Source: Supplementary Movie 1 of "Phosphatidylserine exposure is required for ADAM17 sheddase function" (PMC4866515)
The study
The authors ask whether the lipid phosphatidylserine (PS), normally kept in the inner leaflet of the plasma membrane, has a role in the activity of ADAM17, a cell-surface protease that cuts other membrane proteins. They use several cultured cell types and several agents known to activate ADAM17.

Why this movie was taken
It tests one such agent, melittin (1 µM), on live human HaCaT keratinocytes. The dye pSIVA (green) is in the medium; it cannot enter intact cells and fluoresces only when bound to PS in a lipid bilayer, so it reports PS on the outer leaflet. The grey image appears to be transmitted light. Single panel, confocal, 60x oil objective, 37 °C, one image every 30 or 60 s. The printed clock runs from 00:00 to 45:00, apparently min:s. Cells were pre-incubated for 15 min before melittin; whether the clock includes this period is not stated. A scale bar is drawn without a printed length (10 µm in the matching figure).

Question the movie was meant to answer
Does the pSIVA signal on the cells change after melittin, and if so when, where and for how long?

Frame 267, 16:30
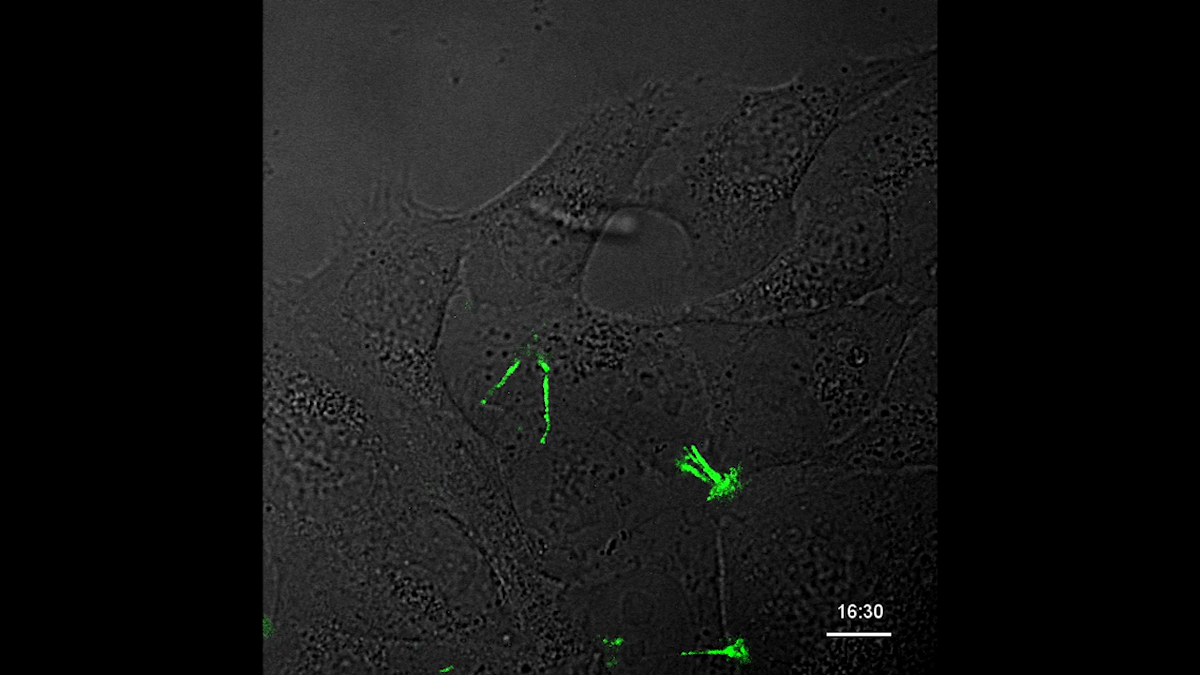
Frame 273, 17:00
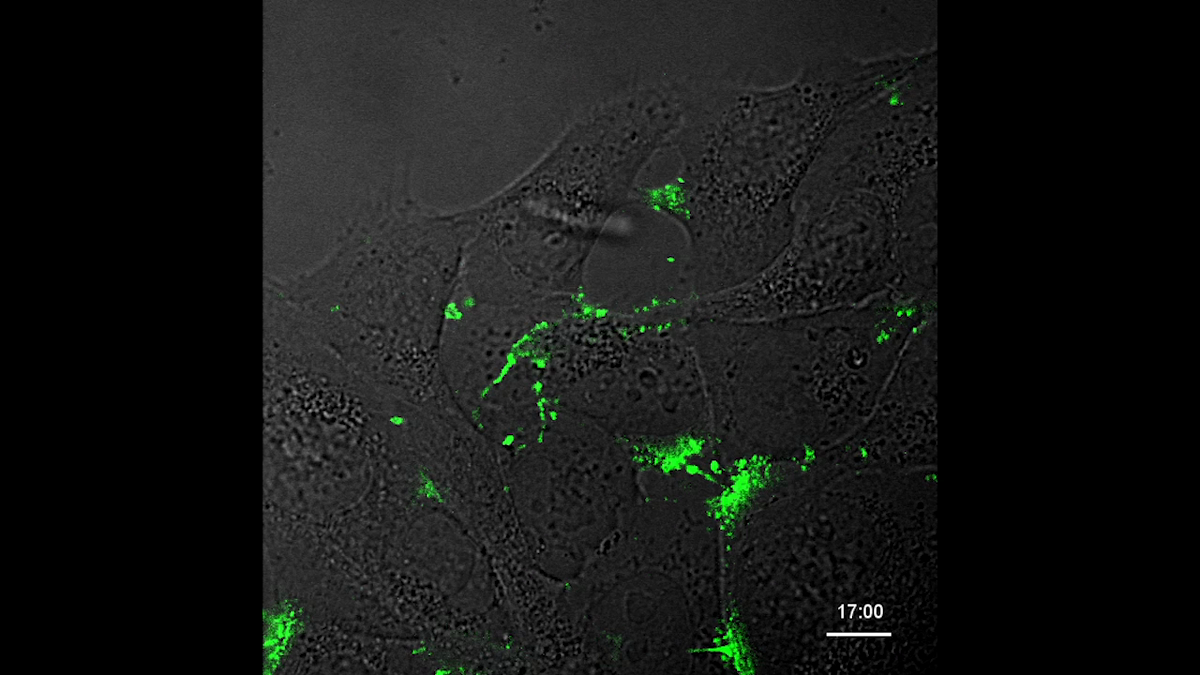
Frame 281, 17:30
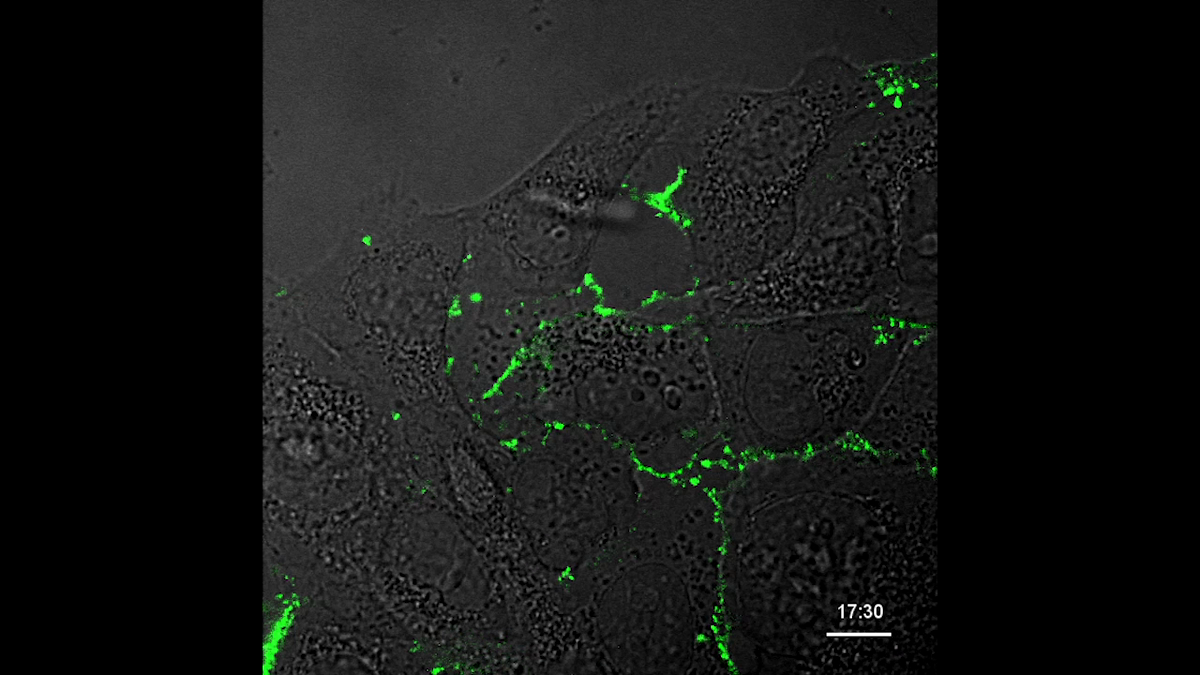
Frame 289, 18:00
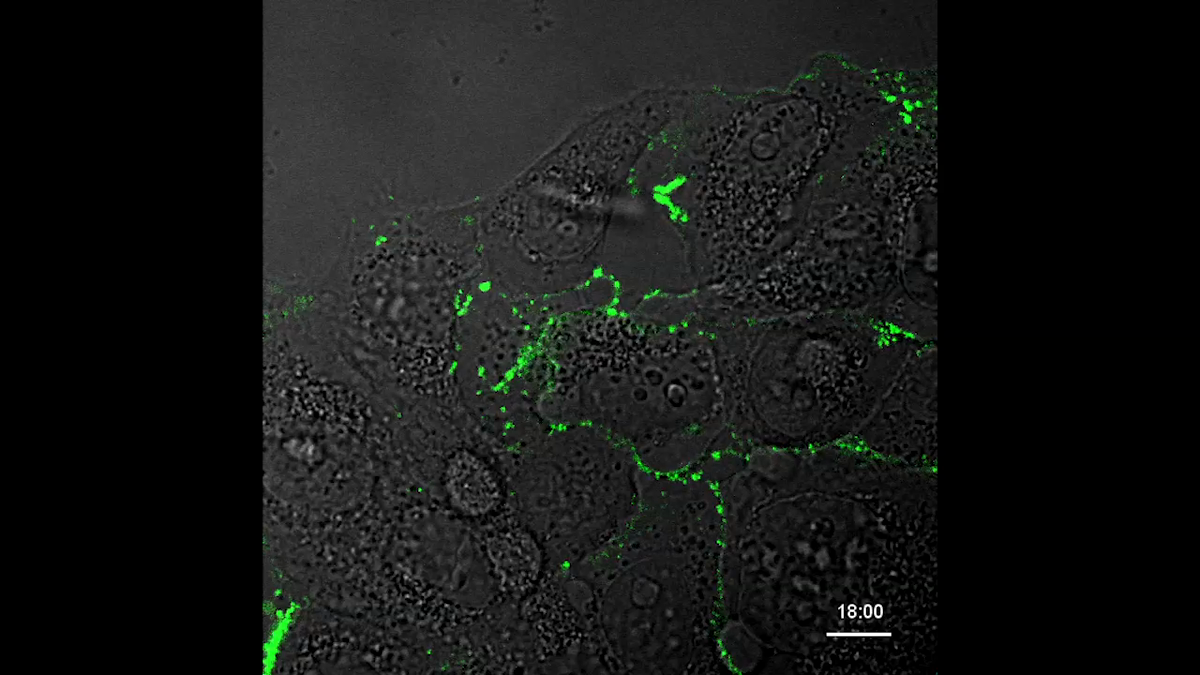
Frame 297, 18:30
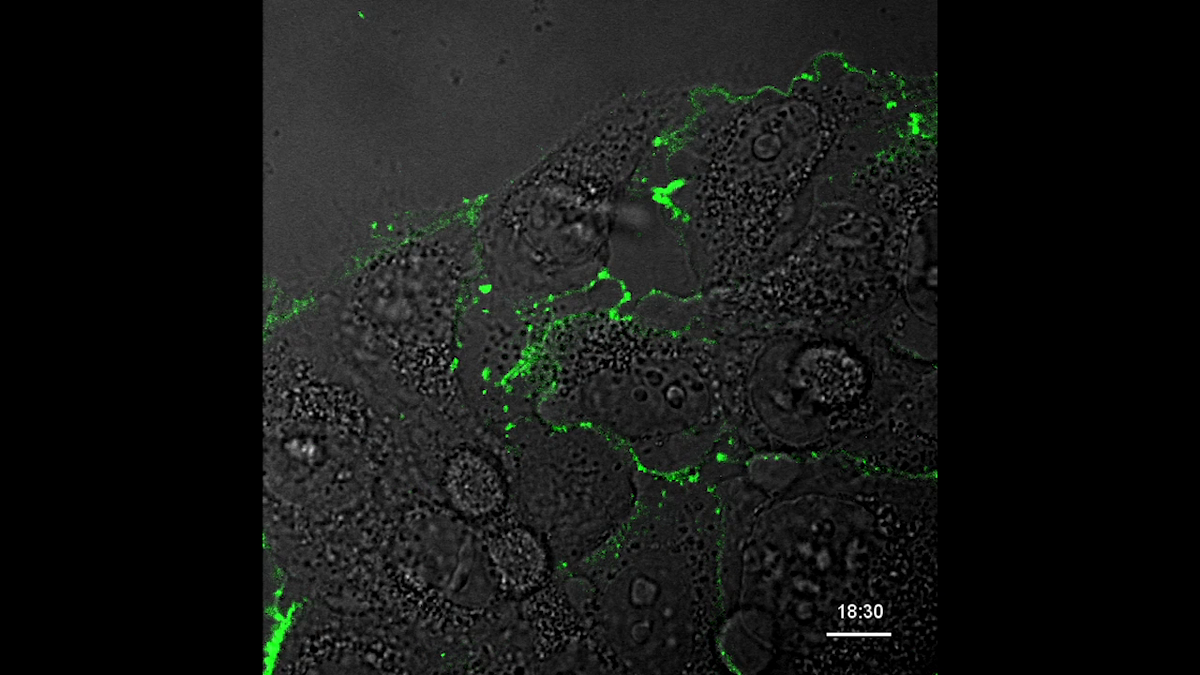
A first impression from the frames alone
The first exposed PS lies on straight filaments that break into beads within 30-60 s. Seen: the earliest signal is two thin straight strands and a fan, not a diffuse surface. By 17:00 one strand is a chain of puncta and the fan has become granular patches. By 18:00-18:30 the surviving strand is a clumped mesh. Known: membrane tubes can pearl when tension, curvature or cytoskeletal support changes. Inference: thin folds, filopodia or retraction fibres between overlapping cells may scramble first because of high curvature or a high surface-to-volume ratio, then pearl as actin support fails. This would be a possible site of vesicle release. Projection of folds is an alternative.

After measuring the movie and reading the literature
First exposed lipid appears as thin threads
In one film of skin cells given bee-venom melittin, the first places to show the inner-leaflet lipid phosphatidylserine include five straight threads, and within a minute three of the four measured ones look broken into dots, but the film cannot show whether the threads truly broke up or simply left the imaged plane as the cells rounded.

What cannot be tested comes first. This film has one plane, one image every 30 s and no membrane or actin label, so nothing in it can prove that a thread is a tube, that it pearled, or that vesicles were released. It is also the only melittin movie.

Melittin makes keratinocytes show phosphatidylserine (PS) outside, described in the paper as spreading over the whole surface with a maximum at 5-10 min. Fig. 1a implies addition at about clock 15:00. Signal is absent at 16:00 and abrupt at 16:30 (0 to 2,736 px). It includes five straight threads in one field: two strands of about 6 and 12 um, two measured fan filaments, and a spike at a lower patch. Fan and lower patch sit at the two ends of one cell border. Hubs and patches are lit too; only 38% of the area passes a strict elongation test. The field had not jumped.

The break-up is mixed. Interrupted profiles develop in 2 of 4 measured lines by 17:00 and 3 of 4 by 17:30; strand 1 instead becomes more continuous (CV 0.53, 0.44, 0.26) and turns into a mesh from 18:00. Strand 2 is the clearest case (CV 0.32, 0.69, 0.99). For the fan, 70% of the 17:00 area lies in new places, so spreading or a shifted section could produce the same profiles. Only 20% and 6% of the first masks of strands 2 and 1 are still lit at 17:00, and no bead was followed.

In ionomycin movies, early thin linear signal appears by eye in 3 of 4, on already visible edges in one of them; endothelial cells do not clearly show it, and a clear thread-to-bead change appears in 0 of 4.

My preferred account, about 60%, is that exposed PS is first detected on slender edges, folds or fibres, and that rounding cells then change what the section contains. Transmitted-light contrast rises about 40% from 16:30 to 18:00, partly perhaps by green bleed-through. Against this stand the near-zero gaps in strand 2, the interrupted fan lines, and the absence of a detectable earlier thread. Real pearling of at least one thread remains about 25% likely: retraction fibres pearl, melittin pearls liposomes, and PS-positive beaded protrusions are known in apoptotic leukocytes.

What is new is small: an unreported onset pattern in one field. A membrane dye with fast z-stacks begun before melittin would decide.

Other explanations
1. True pearling or fragmentation of thin tubes, about 25% for at least one thread. For: 2 of 4 lines interrupted by 17:00, 3 of 4 by 17:30; retraction fibres pearl, melittin pearls liposomes. Against: strand 1 opposite; only 20% of strand 2's first mask persists; fan signal mostly new; no tracked bead; 0 of 4 other movies. Vesicle release: untested.
2. Faster scrambling on high-curvature processes: cannot be separated from brighter edge-on membrane; about 20% as cause of onset. Against: many HUVEC fibres stay dark (by eye, other stimulus).
3. Early entry or access at cell corners, about 15%: 2 corner patches in 1 movie; two strands do not fit.
4. Dye aggregates or debris, <5%: anchored and simultaneous at several sites.
5. Granules imprinting a continuous sheet: not excluded. Near-zero-shift r from -0.074 to 0.061, within far-shift maxima 0.08-0.17; no positive control, and one comparison used a contaminated image.
6. Display threshold or compression: adds to the dotted look of faint signal, but does not explain strand 2 gaps beside stretches near 200.
Accounts 1 and 2 can both hold, so the percentages do not sum to one.

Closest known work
Nearest: PMC4490561 (opened): apoptotic monocytes form beads-on-a-string protrusions that shed annexin V-positive bodies, and a plain protrusion turned beaded within 10 min in T cells. Same: thread-to-bead shape, PS-positive products. Differs: apoptosis, freely extending protrusions, beads 1-4 um, leukocytes, slower.
PMC4866515 (opened): same movie; reports spreading and time course, not the first-minute pattern.
PMC7617726 (opened): review of retraction fibres pearling on breakage or tension; no melittin.
PMC3705284 (opened): melittin causes pearling in PC and 10% PG liposomes; no cells.
PMC12595458 (opened): ionomycin and TMEM16F scrambling; no spatial onset in the passages found.
PMC3931818 and PMC11398502 (not opened): microvesicle shedding after membrane damage.
Left as new: only that, in this one field, the first detected melittin-induced PS signal includes threads and two ends of a cell border. Nine searches of titles and abstracts are not proof of absence.

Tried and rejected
Stage jump at onset: rejected. Blended or repeated frames as cause: rejected, changes within a hold are small. 'All early signal is on filaments': narrowed, as hubs and patches are also lit. 'Both strands bead': rejected, strand 1 goes the other way. 'The fan breaks into patches in place': not supported, 70% of the later area is new, although both fan line profiles do become interrupted. Threads present before in transmitted light: not detected by a test that finds only strong edges; one positive (strand 2, frame 233) did not repeat in frames 249 and 263. Granule imprint: inconclusive, no working positive control. My first draft counted strand 2 alone as beading and left out the fan profiles; corrected here.

